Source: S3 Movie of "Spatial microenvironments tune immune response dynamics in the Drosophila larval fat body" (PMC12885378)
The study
The authors inject bacteria into early third-instar Drosophila larvae and use light sheet fluorescence microscopy of whole, live animals to measure antimicrobial peptide expression in single cells of the fat body, an organ made of sheets of cells suspended in the hemolymph.

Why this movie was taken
It is one of two time-lapse recordings used to follow expression of the antimicrobial peptide Diptericin-A over time. One larva, injected with E. coli-tdTomato, is shown in a single panel. Green: DptA-GFP, a transcriptional reporter; GFP is very stable, so signal reflects accumulated product. Magenta: fat body nuclei (cg>His-RFP per the caption; the methods name the r4 driver for time series). The cg driver also labels hemocytes. The larva was glued ventral side down in halocarbon oil; anterior is left. Frames are maximum intensity projections of 3D stacks (5x objective). The movie starts 6 h after injection; the printed clock runs from 0 to 175 min, about 5 min per frame. Scale bar 500 µm.

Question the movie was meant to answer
How does the DptA-GFP signal behave over time in individual fat body cells and across the tissue?

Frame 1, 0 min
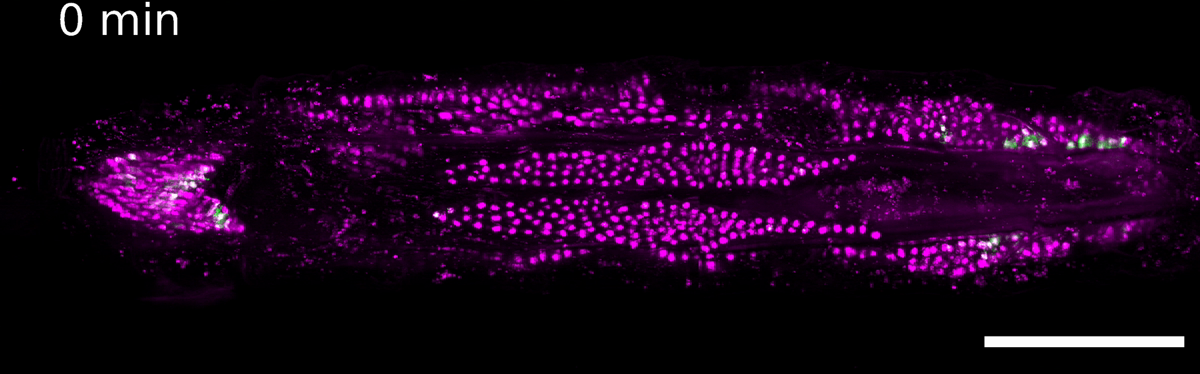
The larval fat body works as the fly's counterpart to liver and adipose tissue: sheets of large, non-dividing polyploid cells bathed in hemolymph, into which they secrete antimicrobial peptides. His-RFP marks their nuclei, revealing an anterior lobe, two long dorsal ribbons and lateral sheets running toward the tail. The many smaller specks are probably hemocytes if cg is the driver, though tdTomato bacteria could contribute.

From other work, DAP-type peptidoglycan shed by E. coli binds PGRP receptors and triggers Imd signalling. The NF-κB factor Relish then enters the nucleus and switches on DptA. Every cell shares the same hemolymph, so the experiment asks whether all respond together or each commits on its own schedule. Because GFP is stable, a cell's brightness records its accumulated output, and a plateau need not mean continued transcription.

Six hours after injection, the response is sparse and regional. DptA-GFP is clear in a few cells along the inner margin of one posterior lateral sheet, weaker in the opposite sheet, and present in part of the anterior lobe. There it fills patchy cytoplasm, probably excluded by lipid droplets. Immediate neighbours remain dark, and the dorsal ribbons are almost silent, so exposure, sensitivity or timing must differ between cells.

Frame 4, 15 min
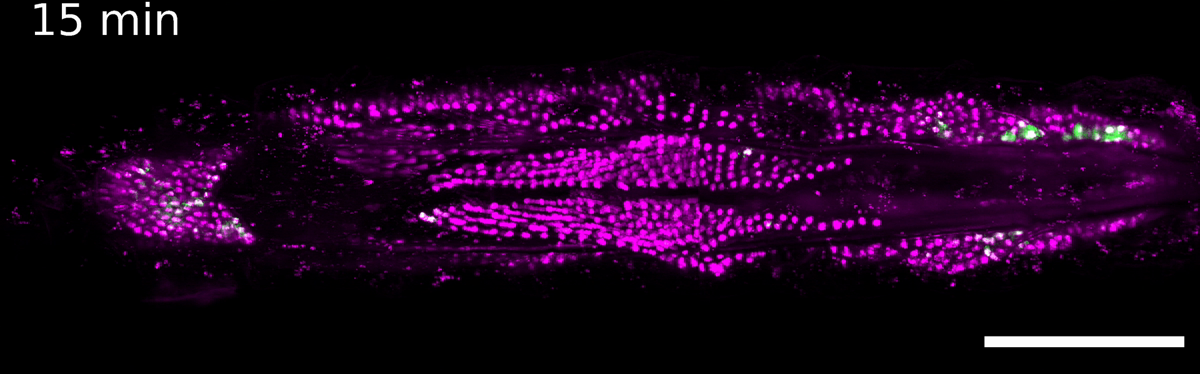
The same minority of fat body cells keeps adding to its DptA-GFP store, while the rest of the organ stays quiet. In the posterior lateral sheet, the cells that were already positive along the inner margin are brighter, and no front of activation spreads from them into their dark neighbours. This favours differences between cells over a signal relayed from cell to cell, though 15 minutes is a short test. GFP must be transcribed, translated and matured, so this gain probably reflects promoter activity that began before the interval.

The dorsal ribbons remain almost dark, but not empty. One cell near the rear of the second ribbon, faintly positive from the start, has roughly doubled its nuclear GFP and now shows a trace in its cytoplasm, so a single cell's accumulation can be followed. The pale cell or two at the first ribbon's anterior tip persist, and a few fainter nuclei lie toward the rear of both ribbons, as at 0 min.

The anterior lobe's positive patch looks rearranged and wider, but the living larva's movements are shifting and stretching this loosely suspended tissue, changing which nuclei are seen in projection. Recruitment of new cells there cannot yet be claimed.

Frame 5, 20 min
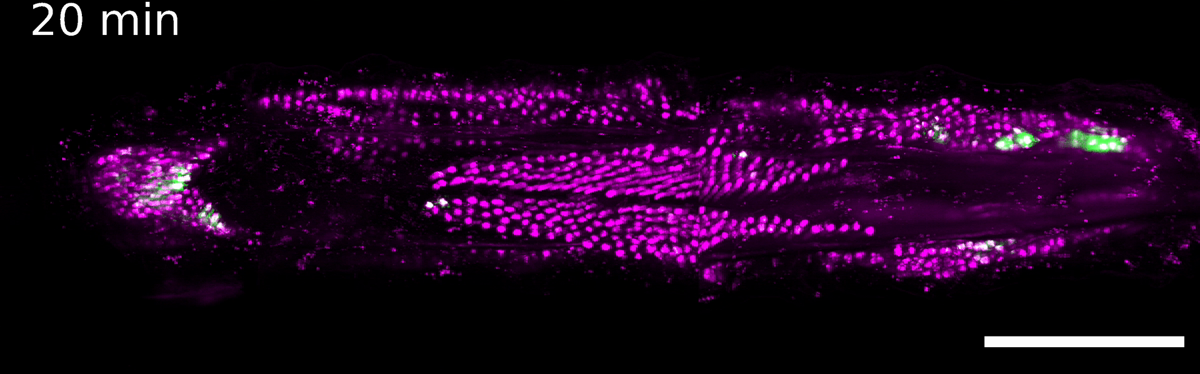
The larva's own movement dominates this interval, and the main DptA-GFP-positive groups are unchanged. The anterior lobe has been pulled forward and narrowed, and its central reporter patch looks far brighter at the rear margin. Its nuclei there are streaked, so motion has smeared each loaded cell over a larger area, and a turn may have brought some into better view. Stacking alone should not explain it, because a maximum projection keeps the brightest value rather than adding overlapping cells. Some real accumulation is therefore likely within a gain too large for five minutes of synthesis. The separate positive group at the lobe's trailing corner persists, with unlabelled cells still between the two.

In the posterior lateral sheet, the same inner-margin clusters look more compact and brighter, again without spreading into dark neighbours. In the dorsal ribbons, the pair at one anterior tip and the lone cell near the rear of the other remain the strongest responders. A few weakly labelled nuclei also lie at mid-body and toward the rear of the first ribbon. The strong responders' persistence through the tissue's shifting supports stable, cell-specific differences in DptA output.

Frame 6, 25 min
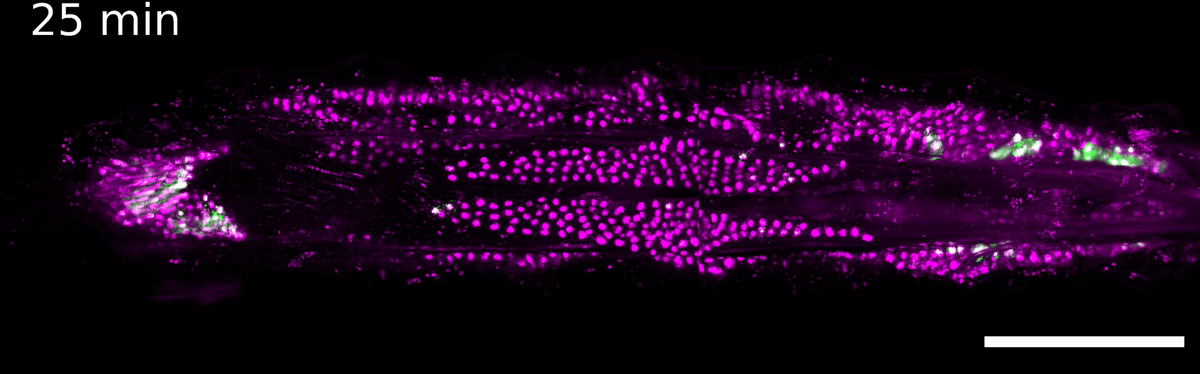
The larva has shifted again, and the tissue's new posture shows how the DptA-GFP-positive groups are built. In the posterior lateral sheet, the rearmost bright mass has been drawn out along the inner margin and now looks like a row of unequal cells, some strongly loaded and some weak, with reporter-negative nuclei still beside them. The sheet's total signal is essentially unchanged, so the same stable GFP has been redistributed rather than lost.

A pale cell at the rear tip of the opposite sheet is visible again. It showed at 5 and 10 min and then dropped from view, so it has been re-exposed rather than newly switched on. A faintly positive cell behind the stretched row may also have moved into view, since nearby nuclei became clearer.

The nuclei of positive cells stand out because GFP overlaps His-RFP there. Free GFP probably diffuses into the nucleus, which lacks lipid droplets, making weak expressers easiest to spot at that site.

The anterior lobe is streaked by movement, so its fuller trailing-corner signal is not secure evidence of recruitment. The dorsal ribbons remain mostly silent, with a few weakly labelled nuclei at mid-body and toward the rear.

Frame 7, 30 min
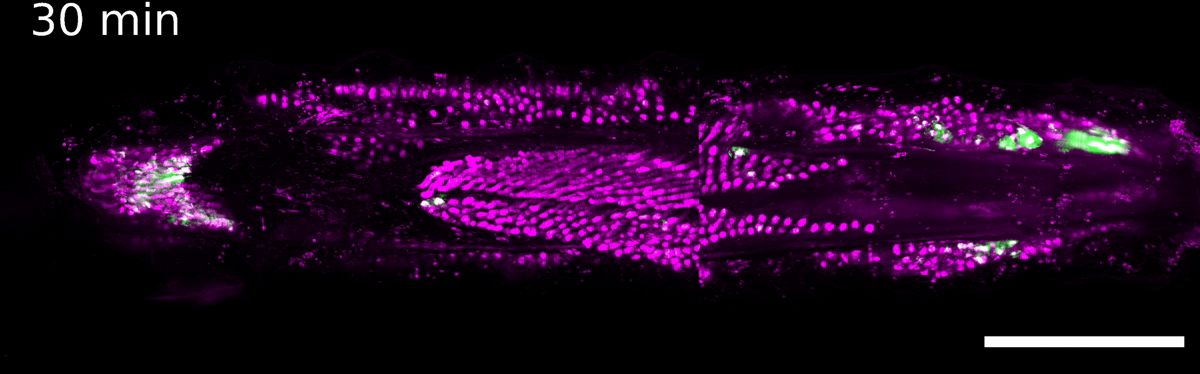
The larva's body movements slide the dorsal ribbons through the hemolymph, drawing their anterior ends together, while their sparse DptA response stays put. The front halves moved while the stack was being collected, so single nuclei are smeared into chains; the abrupt mid-body break is where image tiles captured at different moments meet, not torn tissue.

The ribbons' identifiable positives travel with the tissue. The pair at one anterior tip keeps its bright nuclei and faint cytoplasmic GFP, and a pale nucleus at the opposite tip, already present five minutes ago, is now a pale streak. A few weak nuclei persist at mid-body in the first ribbon, and most other cells remain dark. The lone strong positive in the second ribbon shows more cytoplasmic signal, probably continued accumulation.

The posterior lateral sheet has returned almost exactly to its posture of 20 min, which gives a fair comparison of the same cells. Its bright area along the inner margin is now about 40% larger, so ten minutes of real DptA-GFP accumulation shows through the movement. The opposite sheet's inner margin also looks brighter, but needs confirmation once the larva settles.

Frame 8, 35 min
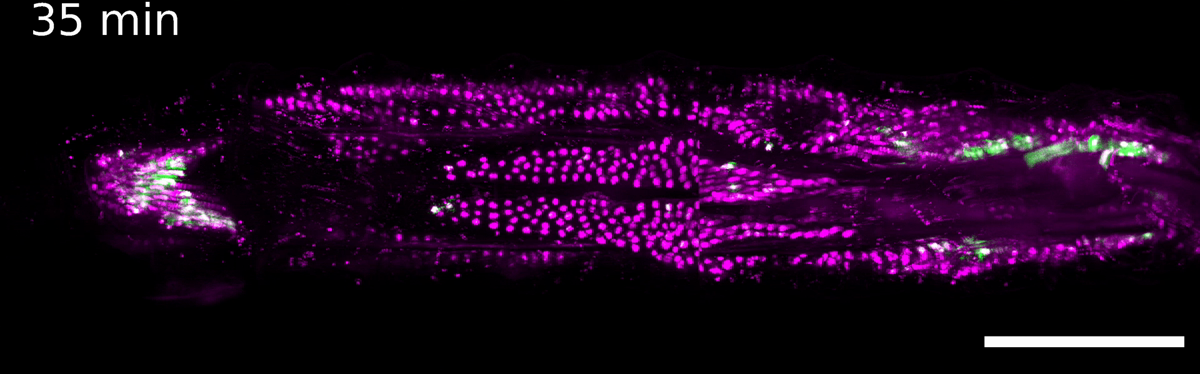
The dorsal ribbons have relaxed apart into two orderly sheets of evenly spaced nuclei, giving a clearer test of which cells there have responded. The pair at one anterior tip still carries strong nuclear GFP with patchy cytoplasmic signal, and the pale cell at the opposite tip persists, so these are stable responders.

Further back, one nucleus in the second ribbon has a pale centre with a trace of GFP beside it. Several mid-body nuclei in the first ribbon are also pale; weak signal was already present in this stretch at 20 and 25 min, so these cells began earlier and are accumulating slowly. Only about one ribbon nucleus in twenty is clearly positive, and most neighbours remain dark.

Movement now affects the posterior fat body instead. The brightest lateral sheet is drawn out again into a thin, streaked row of positive cells, yet its total signal is no lower than five minutes ago, so stretching has redistributed stable GFP. The opposite sheet's inner margin has lost its earlier apparent gain; its cells have probably turned or moved while being recorded, since GFP cannot be degraded that fast.

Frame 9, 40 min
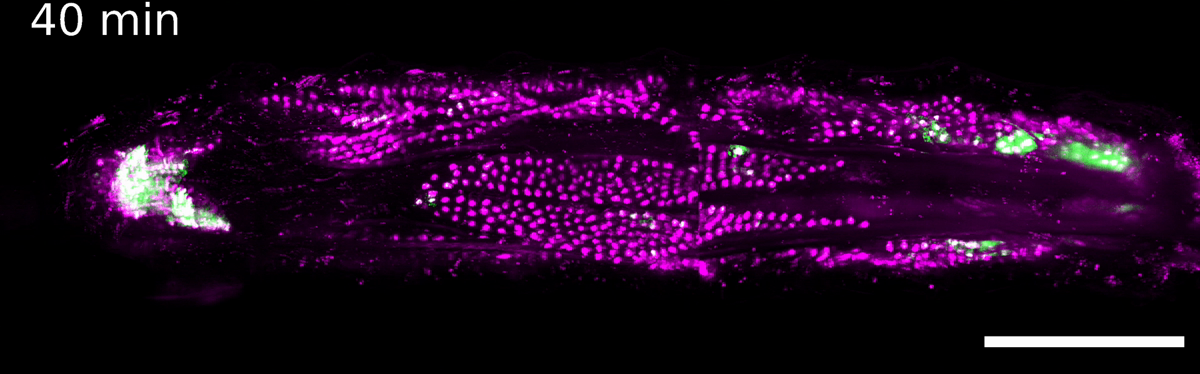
The larva appears to have rolled slightly, bringing more of one anterior lateral sheet into view and with it DptA-positive cells that had been hidden. Dense rows of nuclei have replaced the sparse ones there, including two distinct pale nuclei and a pale chain that is probably one or two cells smeared by movement. Their strongly labelled nuclei imply GFP made well before this interval, so they were probably exposed rather than newly switched on. The response is therefore more widely scattered than earlier views suggested, though most neighbours remain dark.

The dorsal ribbons have slid together, and the tip pair still carries its GFP. Further back in the same ribbon, a short group of pale nuclei is clearer, which strengthens the case for weak responders there. In the second ribbon, the lone positive followed earlier now shows definite cytoplasmic GFP.

The posterior lateral sheet has bunched into a posture close to that of 30 min and holds about a quarter more signal than it did then, so its cells are still accumulating DptA-GFP. The anterior lobe has brightened more abruptly. Its nuclei are smeared, which inflates the step, but packing by itself adds no brightness to a maximum projection, so part of the gain is probably real.

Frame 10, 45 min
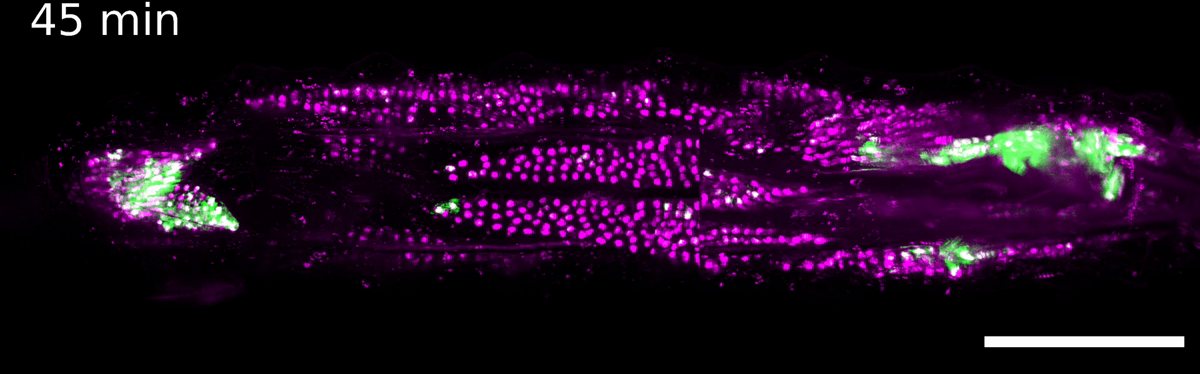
The larva's movement has swept the posterior fat body through the light sheet during collection, so the sudden expansion of DptA-GFP there is not a burst of recruitment. Positive cells along the inner margin now form much larger masses with frayed, inward-projecting edges, and nearby nuclei repeat as comb-like stripes, the mark of one nucleus recorded at successive depths while moving. The opposite sheet's cluster is fanned out the same way. Five minutes is too short for new GFP to fill such an area, although slow accumulation may continue underneath.

The anterior lateral sheet has narrowed again and its newly seen pale cells have largely disappeared from view, supporting exposure by rolling rather than activation.

The dorsal ribbons have separated, and the tip pair shows clearer cytoplasmic GFP than before, possibly real accumulation in known responders. Most neighbours stay dark. The anterior lobe's trailing corner now resolves into many positive nuclei with patchy GFP, so the response there is dense, unlike in the ribbons.

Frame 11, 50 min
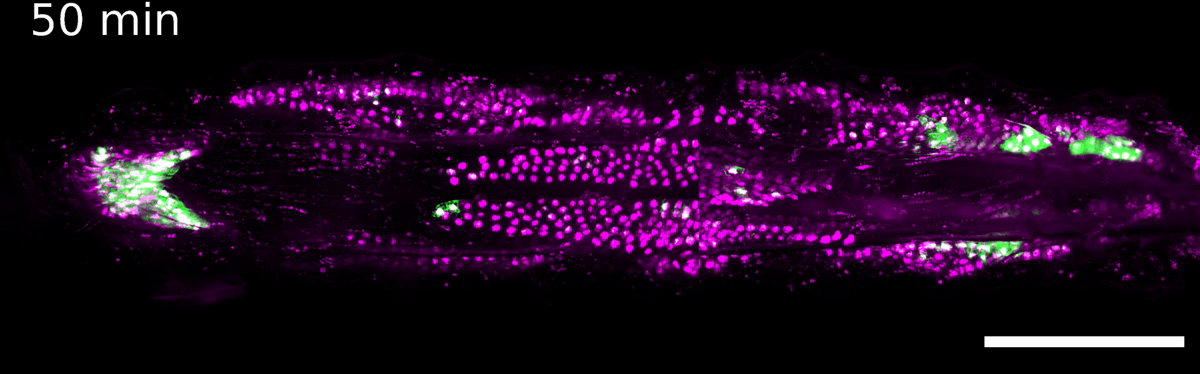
The posterior fat body has settled, and the large DptA-GFP masses of five minutes ago have shrunk back to discrete groups of cells. GFP is too stable to vanish that fast, so this confirms that motion had inflated them. Along the inner margin of the brighter lateral sheet, three groups remain, separated by stretches with little signal. The front group looks larger, with several positive nuclei in patchy cytoplasm, but it has also shifted and spread into view, so recruitment is unproven. Just ahead of it, a few pale nuclei sit among dark ones, showing graded output between near neighbours.

In the opposite sheet, the fanned cluster has become a row of positive cells along the inner margin, while most cells farther out stay dark. Both sheets therefore respond mostly at that edge; local exposure to bacteria or hemolymph flow is one possible reason.

The ribbons' tip pair and rear pale nuclei persist. Pale nuclei have reappeared in the anterior lateral sheet, again fitting changing exposure. The anterior lobe has only changed shape.

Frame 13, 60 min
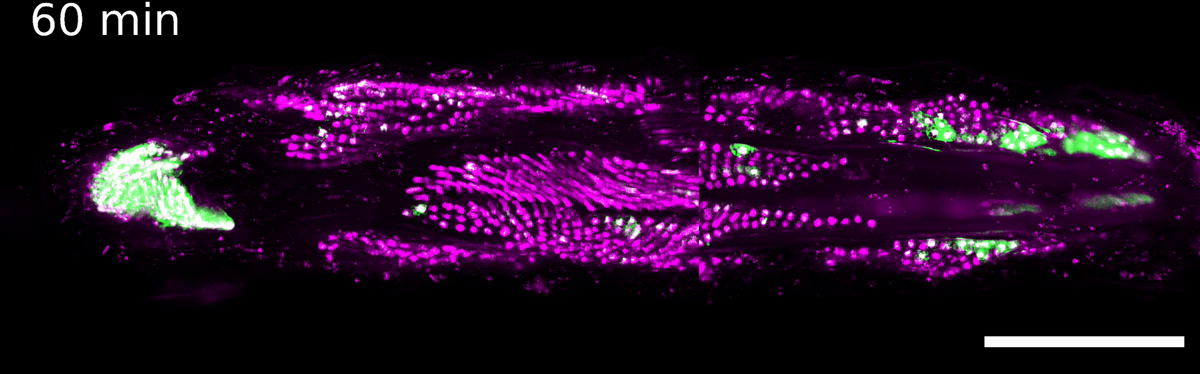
Scattered cells in the dorsal ribbons are now accumulating enough DptA-GFP to stand out, so the response is strengthening from separate sites rather than as a travelling wave. In the rear of the second ribbon, where the tissue is sharp, the lone positive cell has a bright nucleus ringed by a GFP mesh, with a weaker positive cell behind it. The mesh is probably cytoplasm threading between lipid droplets. Farther forward in the first ribbon, the group of pale nuclei also shows cytoplasmic GFP, though movement has shifted and smeared that region.

The brighter posterior lateral sheet has returned to nearly its earlier posture. Its three groups persist, the rearmost is fuller, and pale nuclei are clearer between groups, suggesting modest real accumulation and perhaps weak responders becoming detectable.

The anterior lobe looks uniformly bright, but its streaked nuclei show that movement inflates this gain. The faint midline streaks lack distinct nuclei and parallel the bright posterior groups, so they are probably scattered light rather than new responders.

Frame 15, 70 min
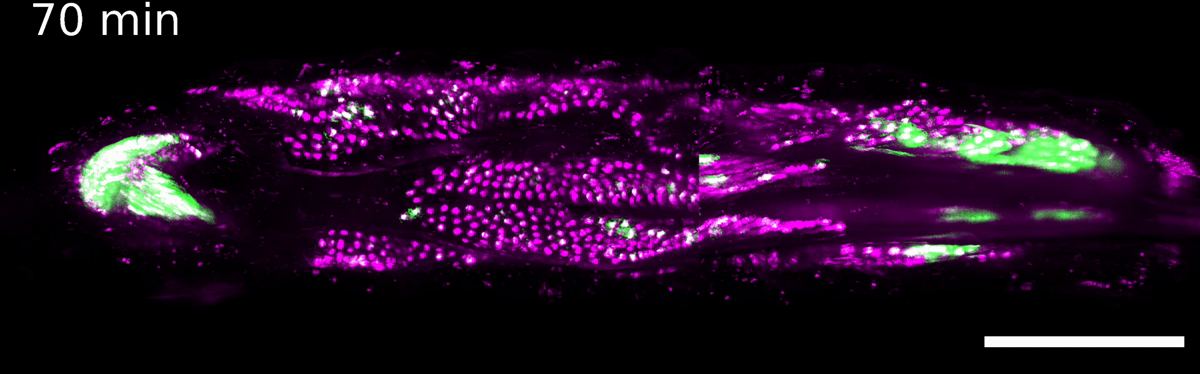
More cells in the quiet parts of the fat body now carry detectable DptA-GFP, again as scattered individuals and small groups. With the front of the dorsal ribbons at rest, nuclei are crisp and many toward mid-body have pale centres among dark neighbours. The first ribbon's group keeps its cytoplasmic GFP mesh. These weak responders probably cross the detection threshold at different times, although the earlier smearing prevents dating their onset. The anterior lateral sheet has spread into view, showing a cluster with cytoplasmic GFP as well as pale nuclei, so exposure and accumulation are mixed there.

In the brighter posterior lateral sheet, the two rear groups held their posture for five minutes, then slid forward and merged as the body moved. Their joining is therefore crowding, not recruitment of the cells between them. The midline streaks shifted forward and brightened with them, still without distinct nuclei, which fits scattered or reflected light, though deeper fat body remains possible.

The anterior lobe has opened into two strongly positive arms, with weakly labelled nuclei between.

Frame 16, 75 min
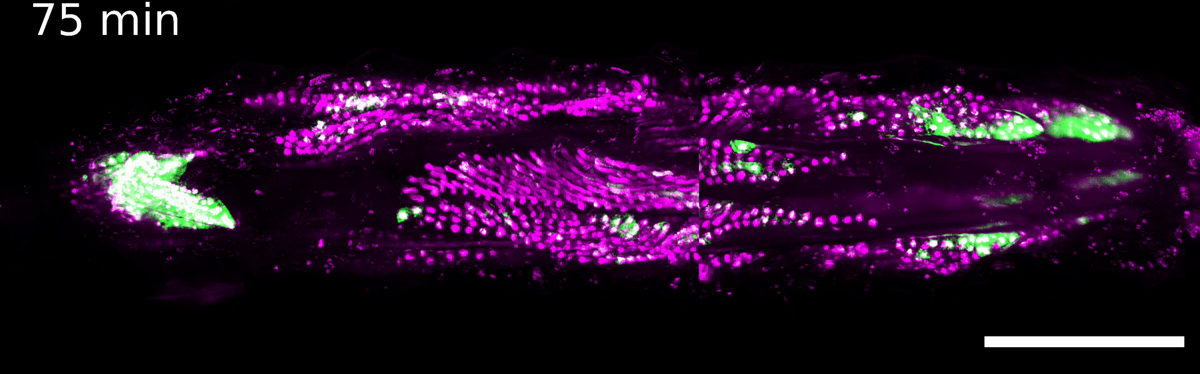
The posterior fat body has slid back and settled, and its DptA-GFP cells have separated again into the three inner-margin groups seen before. The cells between the rear two did not join the response, confirming that the merger was crowding. Many nuclei outside the front group remain dark beside strong responders, so hemolymph-borne exposure alone does not make neighbours respond equally. In the opposite sheet, the inner-margin row now resolves into many GFP-filled cells, and one pale nucleus stands out along its thin rear strand.

The second dorsal ribbon's rear has also sharpened, showing its lone responder strongly loaded and another cell nearby with clear cytoplasmic GFP. This supports continued accumulation in scattered cells, though smearing hid them five minutes ago.

The midline streaks moved backward with the bright groups and faded; they may be reflections from the air-filled tracheal trunks. Small specks between the sheets, probably hemocytes, show no evident DptA-GFP. The anterior lobe has folded together again.

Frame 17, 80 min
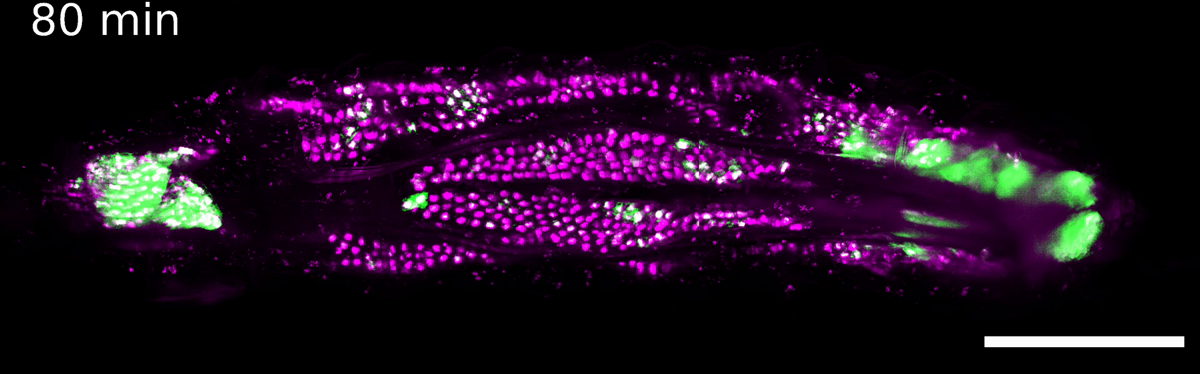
The larva has drawn its tail forward, and the contraction appears to have brought strongly DptA-GFP-positive fat body near the tail into view. A large positive mass now curves across the rear end behind the brighter lateral sheet, where almost nothing was visible five minutes ago. That much stable GFP cannot have been made so quickly, so these cells probably responded earlier, deep or ventral to the visible tissue. Their blurred outlines and few resolved nuclei fit a deep position. Earlier views therefore underestimated the posterior response, and deeper fat body becomes a stronger alternative for the midline streaks. The sheet's groups have also run together by crowding, while the opposite row has shifted forward and mostly turned out of view.

The dorsal ribbons are crisp along their length: the tip pair, the first ribbon's group and several cells at the second ribbon's rear stand out, but most neighbours remain dark. The anterior lateral sheet has spread again, exposing two clusters of pale nuclei.

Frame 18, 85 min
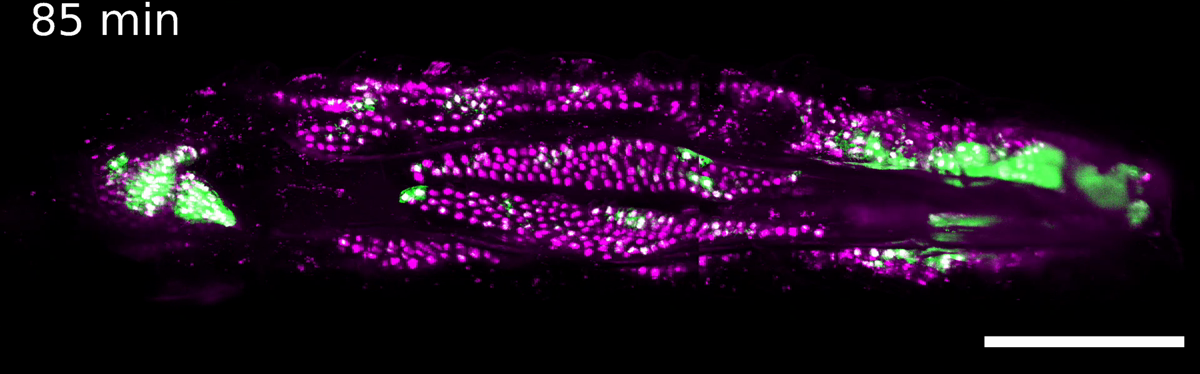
The larva's tail has extended again, and the DptA-GFP-positive tissue that had curved across the rear end now lies farther back as a dimmer, diffuse patch, separated from the lateral sheet by a gap. GFP is too stable to be lost in five minutes, so these cells have probably sunk or turned away from the light sheet. Their persistence after the posture changed supports a real posterior group of responders, usually hidden from view.

In the brighter lateral sheet, the rear mass has sharpened into a run of strongly loaded cells, with several positive nuclei visible within shared bright cytoplasm. Small dark nuclei border it on the outer side, so the response is still confined mostly to the inner margin. The opposite sheet's row has returned to view, as expected if it had only turned away.

One cell at the second dorsal ribbon's rear shows fuller cytoplasmic GFP, consistent with slow accumulation, and the tip pair persists. Most ribbon cells stay dark. The anterior lobe has narrowed, exposing a small separate positive group ahead of it.

